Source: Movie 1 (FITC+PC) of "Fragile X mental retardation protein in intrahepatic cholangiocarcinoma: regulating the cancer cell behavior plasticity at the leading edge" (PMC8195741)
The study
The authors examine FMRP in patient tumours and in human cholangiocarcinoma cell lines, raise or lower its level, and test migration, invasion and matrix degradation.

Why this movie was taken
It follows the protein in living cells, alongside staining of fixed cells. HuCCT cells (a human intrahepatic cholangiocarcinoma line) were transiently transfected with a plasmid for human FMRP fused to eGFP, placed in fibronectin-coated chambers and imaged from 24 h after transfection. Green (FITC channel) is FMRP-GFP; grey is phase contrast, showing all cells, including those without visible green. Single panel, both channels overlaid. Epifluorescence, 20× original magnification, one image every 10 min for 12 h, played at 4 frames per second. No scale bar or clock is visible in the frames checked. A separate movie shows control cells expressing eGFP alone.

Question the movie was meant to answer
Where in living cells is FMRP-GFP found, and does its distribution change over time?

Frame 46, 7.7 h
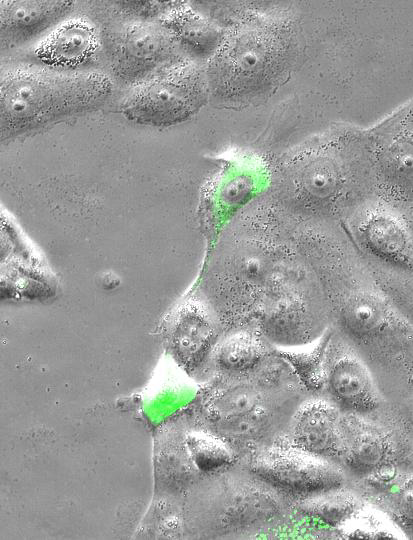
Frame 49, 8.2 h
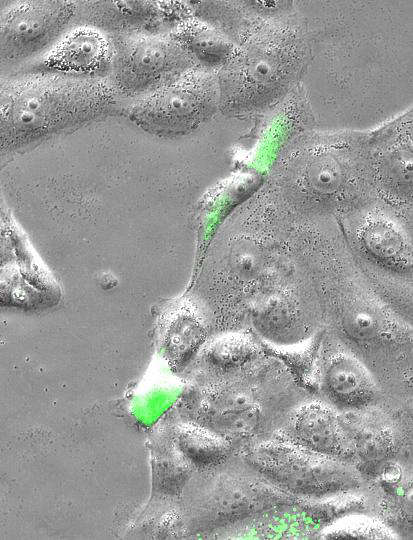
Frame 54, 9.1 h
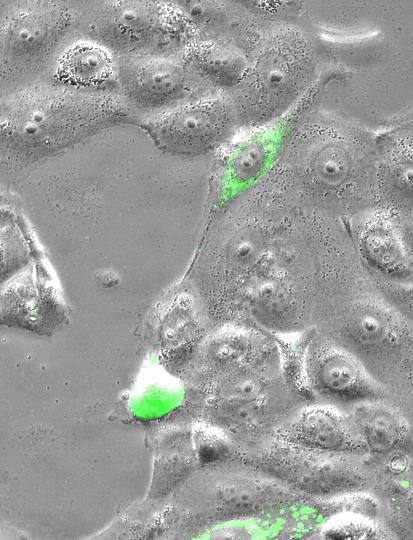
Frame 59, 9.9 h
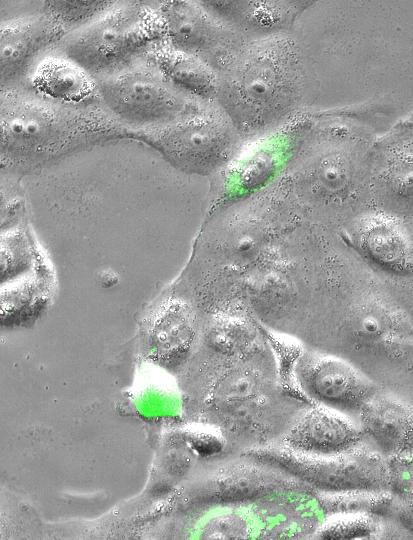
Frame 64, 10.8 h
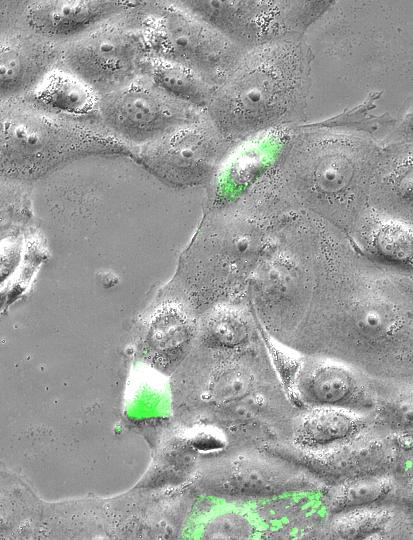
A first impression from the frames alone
Diffuse FMRP-GFP breaks up into many discrete bodies within about 20 minutes. The notes record smooth peripheral signal separating into bodies at about 7.4 to 7.5 h, rising to about 23 resolved bodies by 7.7 h, then fewer and larger ones by 9.9 h. The nearby compact focus stays sharp, which argues against focus alone. FMRP is known to join stress granules, but overexpression aggregation fits equally, and bright clumps also occur with eGFP alone. Part of the rise in number could come from more of the cell entering the field.

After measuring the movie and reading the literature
One cell's FMRP-GFP haze gathers into bodies
In one cancer cell making extra glowing FMRP, small spots were already present when the cell came into view; between two images ten minutes apart their share of the visible glow about doubled, and they later became fewer and larger, which probably means the overproduced protein was clustering, although a local change of cell height is not ruled out.

FMRP binds messenger RNA and enters cytoplasmic granules. The finding rests on one cell: 1 event in Movie 1, and 0 in the two other recordings opened. The tests that would settle it (z-stack, granule marker, photobleaching, whole cell in view) cannot be run on these files.

What is seen. The cell already carries interior puncta at frames 38-40, an hour before the reported onset; only its outer lobe is smooth. Between frames 44 and 45 the lobe becomes punctate. The share of signal in bodies goes from 0.24 to 0.48 and reaches 0.65 by frame 49, while visible area grows only 11%. Bodies then become fewer and larger, though saturation and a perinuclear sheet entering view make late sizes unreliable.

What speaks against a simple redistribution. Total signal rose 22% at the step, and only about a third of the gain in bodies is matched by loss outside them. In the fixed lobe box the haze barely fell. Frame 45 blurred by 2 px looks much like the frame 44 lobe, so a local change of height is possible. The compact spot that the first reader used as a focus control is saturated.

What speaks for real gathering. The migrating cell and the phase image did not sharpen at the step, so the microscope did not refocus. Interior texture also rose where puncta were already sharp. The share was rising before and after the step. I put real gathering at about 65%.

Controls. The one Movie 2 cell measured stays at 0.10-0.18 over frames 1-17; no onset is seen. In Movie 3 the measured left eGFP cell has no bodies and the right-hand group 0.03 or less. Bright eGFP clumps there come from a round object breaking apart.

Cause is untested. Expression-driven FMRP granules are the likeliest (inferred): fly cells transfected with GFP-FMRP form granules without stress (PMC8903291; PMC3567066). Stress granules remain possible; the one neighbour measured did not respond.

The source paper reports FMRP-GFP granules and shows bodies in stills, but no onset in the passages read. Fig 3c uses frames 47-50 of this movie in panels that leave this cell out. Nearest paper opened: PMC3567066. What is left as new is one possible filmed onset, in a human cancer cell and without an added stressor: a modest new case of a known behaviour.

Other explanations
1) Local height change bringing existing puncta into focus: about 25%. For: blur of about 2 px in the lobe and about 1 px in the interior matches texture; total signal rises at the step. Against: texture rose also in the interior, where puncta were already sharp (14.0 to 22.5); the blurred interior keeps a median of 41 against 33 seen; growth continues afterwards. 
2) Existing interior puncta moving into a granule-poor lobe: may contribute. For: smooth rims reappear at frames 54-64; puncta cannot be tracked (frame-to-frame correlation 0.35-0.61). Against: number in the whole visible cell rises 16 to 23. 
3) Stress granules: about 15%. For: FMRP enters them within 15 min of arsenite (PMC3567066). Against: the one neighbour measured, the migrating cell, does not follow (share 0.144 at frame 42, 0.093 at frame 46); bodies persist to the end. No marker, so untested. 
4) Codec blocking: under 5%. For: in frame 44 the lower edge of the smooth zone lies on a 16-px block row (y=528). Against: that edge moves with the cell over frames 41-44, and the separately encoded overlay agrees. 
5) Cell death or engulfed debris: about 5%. For: the bright eGFP clumps in Movie 3 come from a bright round object breaking apart. Against: this cell stays flat with an intact nucleus.

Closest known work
Nearest: PMC3567066 (opened in passages). GFP-dFMRP expression alone induces granules in unstressed Drosophila Schneider cells, and live cells without preformed granules move it into stress granules within 15 min of arsenite. Same: tagged FMRP, overexpression, bodies, similar speed. Differs: fly cells, and the filmed onset follows a stressor. 
PMC8903291 (opened in passages): 98% of S2R+ cells transfected with GFP-FMRP form many small round granules. Differs: no spontaneous onset filmed in the passages read. 
PMC4237350 (abstract only): UVC-induced stress granules with FMRP. PMC8294762 and PMC10625159 (abstracts only): FMRP condensates. 
PMC8195741 (source; opened): granules in HuCCT, onset not described. 
LEFT AS NEW: only a possible filmed onset without added stressor, in one HuCCT cell.

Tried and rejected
First cell mask filled nearly the whole box (about 11,000 px): its band counts and CV were discarded and replaced by checks. The Movie 2 migrating-cell mask leaked into bright background (about 35,000 px): not used and not remeasured. Compact spot as focus control: saturated, so downgraded. Blur test: does not decide. Elongation of late bodies: median aspect ratio noisy (1.5-2.4), no claim. The first reader's remark that clumps occur with eGFP alone: they come from a bright round object that breaks up, not from haze in a spread cell.

